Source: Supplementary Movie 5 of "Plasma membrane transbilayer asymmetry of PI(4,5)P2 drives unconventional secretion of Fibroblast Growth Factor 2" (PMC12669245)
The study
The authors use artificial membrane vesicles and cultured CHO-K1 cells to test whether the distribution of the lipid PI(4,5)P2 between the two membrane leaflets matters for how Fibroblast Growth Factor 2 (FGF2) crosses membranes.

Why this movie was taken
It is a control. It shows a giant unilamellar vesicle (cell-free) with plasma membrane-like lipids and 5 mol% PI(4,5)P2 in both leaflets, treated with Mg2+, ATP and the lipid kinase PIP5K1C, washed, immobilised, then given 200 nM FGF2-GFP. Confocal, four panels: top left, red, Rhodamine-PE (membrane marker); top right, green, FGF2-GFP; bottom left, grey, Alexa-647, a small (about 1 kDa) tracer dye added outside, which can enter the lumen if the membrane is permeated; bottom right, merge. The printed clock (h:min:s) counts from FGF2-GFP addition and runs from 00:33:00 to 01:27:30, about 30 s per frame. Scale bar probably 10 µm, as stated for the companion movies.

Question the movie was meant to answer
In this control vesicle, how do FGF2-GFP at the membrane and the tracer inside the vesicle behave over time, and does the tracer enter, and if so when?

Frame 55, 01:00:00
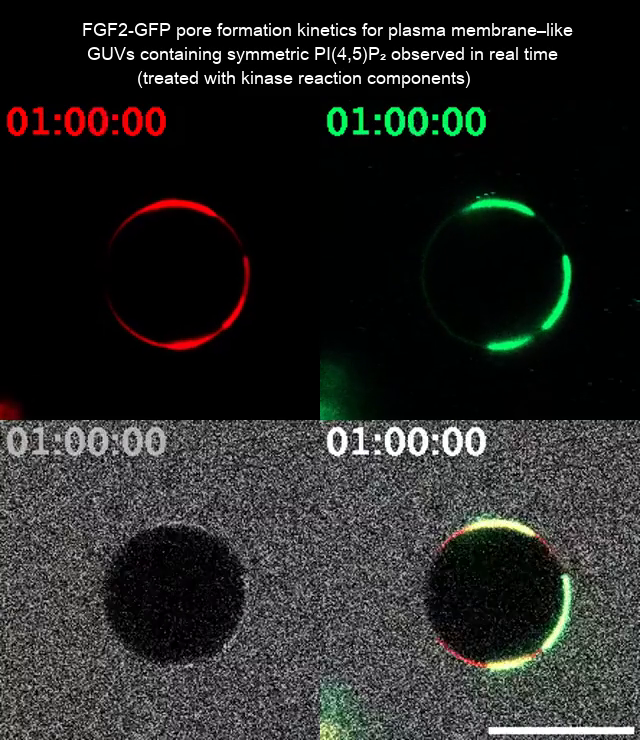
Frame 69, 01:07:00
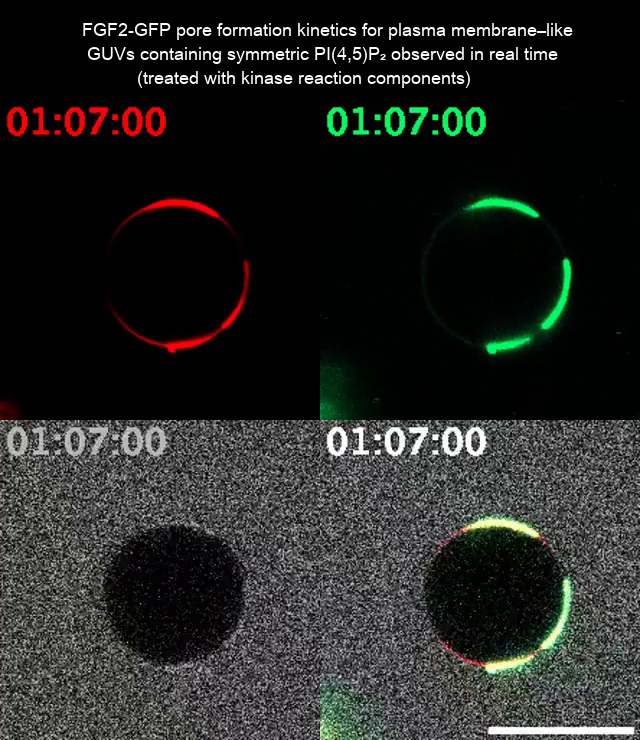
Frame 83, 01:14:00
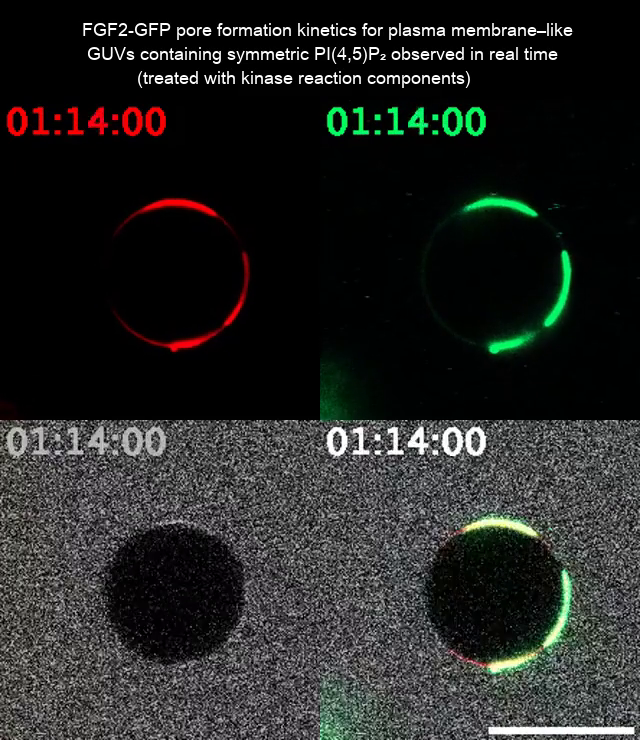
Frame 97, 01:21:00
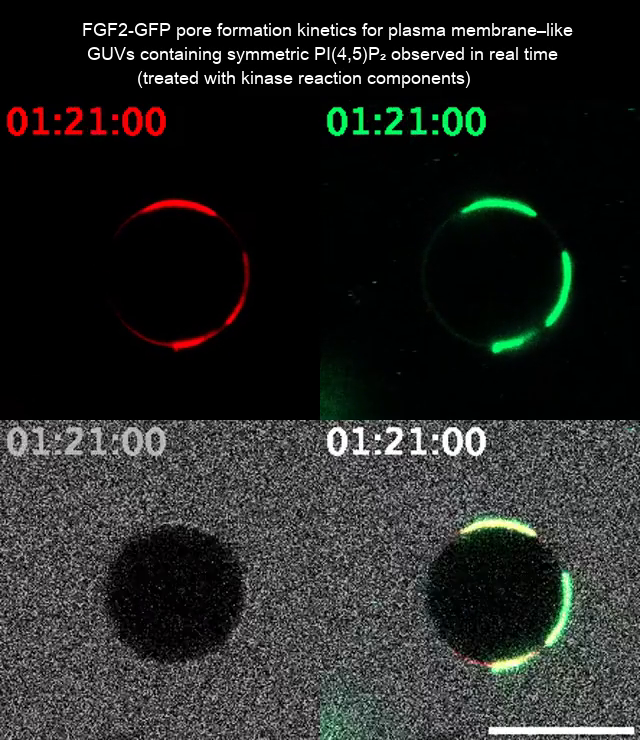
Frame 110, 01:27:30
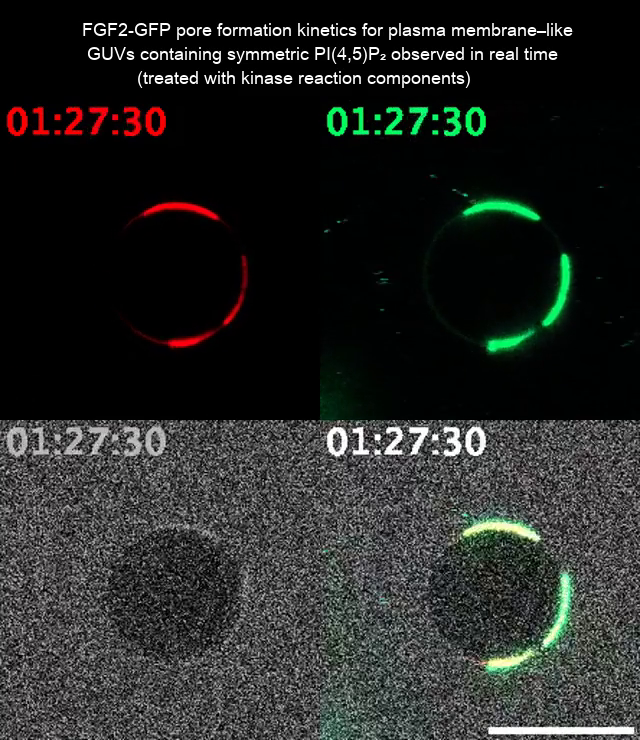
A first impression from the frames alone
The vesicle section contracts as tracer enters: possible tension release through a transient large pore. Between 01:25:30 and 01:27:30 the pole-side patch sits slightly closer to the vesicle centre while the flank patch stays nearly in place, and the gap between them looks shorter. The notes measured about 3% narrowing over the last two frames. Known from other GUV work: a tense vesicle can open a macropore, expel volume and shrink by a few percent in radius. Inference: FGF2 binding, domain compaction or adhesion might raise tension until the bilayer opens, an alternative to a defined protein-lined or toroidal oligomer pore. A 3% smaller radius would mean roughly 9% less volume if the vesicle stayed spherical. Focus shift is a serious rival, since an earlier step at 57:00 came without a leak.

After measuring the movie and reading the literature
Vesicle outline shrinks suddenly as it leaks
In one artificial vesicle the imaged outline shrank by nearly 3% in the same minute that dye entered, which may be a release of tension but could still be a small focus shift, because only one plane was imaged.

The deciding test, a z-stack through the opening, does not exist, and one of the two other leaking movies speaks against a lasting contraction. What follows concerns one vesicle.

Seen: the vesicle excludes dye until frame 108 (01:26:30), then its lumen rises from 10% to 21% and 61% of the outside signal in two frames. In those frames its fitted radius falls from 71.1 to 69.1 px in red, and similarly in green. Each drop is more than ten times the frame-to-frame noise. If still spherical, it lost about 8% of its volume. The change lies in frames 109-110.

Four of 109 intervals hold a sharp drop: frames 11, 49, 109 and 110. The first reader took the frame-49 step as leak-free. It may not be: lumen signal rose about one percentage point there, the strongest change point before the leak (permutation p between 0.001 and 0.01), and faded over some 25 frames, as bleaching of trapped dye would do. But regions were chosen afterwards, and about half of that rise could be focus if movie 4 is the guide. Frame 11 has no significant dye.

Focus is the main rival, about one in three. Against it: coincidence with dye entry, a nearly unchanged domain pattern, and a neighbour whose dimming predicts almost none of the drop. For it: the centre shifts and the neighbour dims slightly at the same frames, the green edge widens while the red narrows, and the pattern changes at frame 11. The pattern contrast with movie 3 is weakened by that movie's clock gaps.

Repeats: movie 4 falls 1.3% at its leak but drifts in focus; movie 3 falls 3.2% but recovers to within 0.4% on a later section. Thus 0 of 2 repeat cleanly. Two FGF2-free movies of 15 minutes show no step above 0.5%.

Untested: tension, its cause and pore type. Contraction is what a tense vesicle does when any pore opens, so it does not point to a large pore instead of an FGF2 pore; the filling rate fits a few 5-10 nm openings as well as brief large ones. Light damage remains possible, although unsensitised vesicles in the nearest paper I opened, PMC8323123, neither leaked nor shrank.

The source paper scores the dye entry and invokes membrane stress, but no size measurement appeared in the passages, Fig. 4 and supplements checked; Figs. 3 and 5 were not opened. Stepwise release through transient pores is known in osmotically stressed vesicles. What is left as new is one FGF2-treated vesicle that appears to contract as it leaks.

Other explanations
(1) Focus/stage shift, P about 0.35: for, points a-g above; about 0.5 um suffices if the section was already off-equator (inference). Against: coincidence with dye entry; frame-49 lumen rise of 0.010, while the focus slope in movie 3 is only 0.001-0.002 per % radius. But in movie 4 the ratio rises about 0.0055 per % radius while it drifts (0.121 to 0.142 over -3.8%), which would explain about half of it. (2) Light-driven lipid oxidation giving area loss and transient pores, P about 0.3 as contributor: dyes and repeated scanning present; no 90-min FGF2-free movie; in PMC8323123 vesicles without sensitiser neither leaked nor shrank. (3) FGF2/PI(4,5)P2-driven tension, P about 0.3 as contributor: argued by the authors, not measured; not separable from (2). (4) Osmotic mismatch: Methods allow 5-20 units; would give swelling between steps, not seen; less likely. (5) Contraction as a consequence of any pore rather than its cause: equally compatible at 30 s sampling. (6) Red particle touching the rim at frame 109: single coincidence. Contributors (2), (3) are not exclusive.

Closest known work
Nearest: PMC8323123 (opened passages): light on Ce6-sensitised Rhodamine-PE vesicles in Alexa-647 gives transient pores, dye influx (tau 3.35 min) and volume loss to about a quarter. Same: dye influx with shrinkage, same type of dyes. Differs: sensitiser and 405 nm light, no protein. PMC4197780 (opened passages): stepwise loss through transient pores in osmotically tense, phase-separating vesicles. Differs: hypotonic bath and swelling between bursts. PMC10267887 (opened passages): FGF2 vesicle leakage; no contraction in the passages found; 12-14% leaky without protein. PMC12669245 is the source. Only openings read: PMC11481189, PMC10859933, PMC5601999, PMC8188222. Left as new: one FGF2-treated vesicle whose section contracts as dye enters.

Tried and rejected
Edge width as focus test: split result, green widens, red narrows. Neighbouring aggregate as focus gauge: weak. Domain pattern against movie 3: supportive but confounded by clock gaps. Movie 3 as replicate: rejected. Clock gaps in the main movie: none implied by the printed clock (109 x 30 s = 54.5 min). Local entry site at frame 109: none, filling uniform. Ellipticity 0.56 -> 0.94 px at frame 110: too small to read as slackness. A check failed for a missing module.

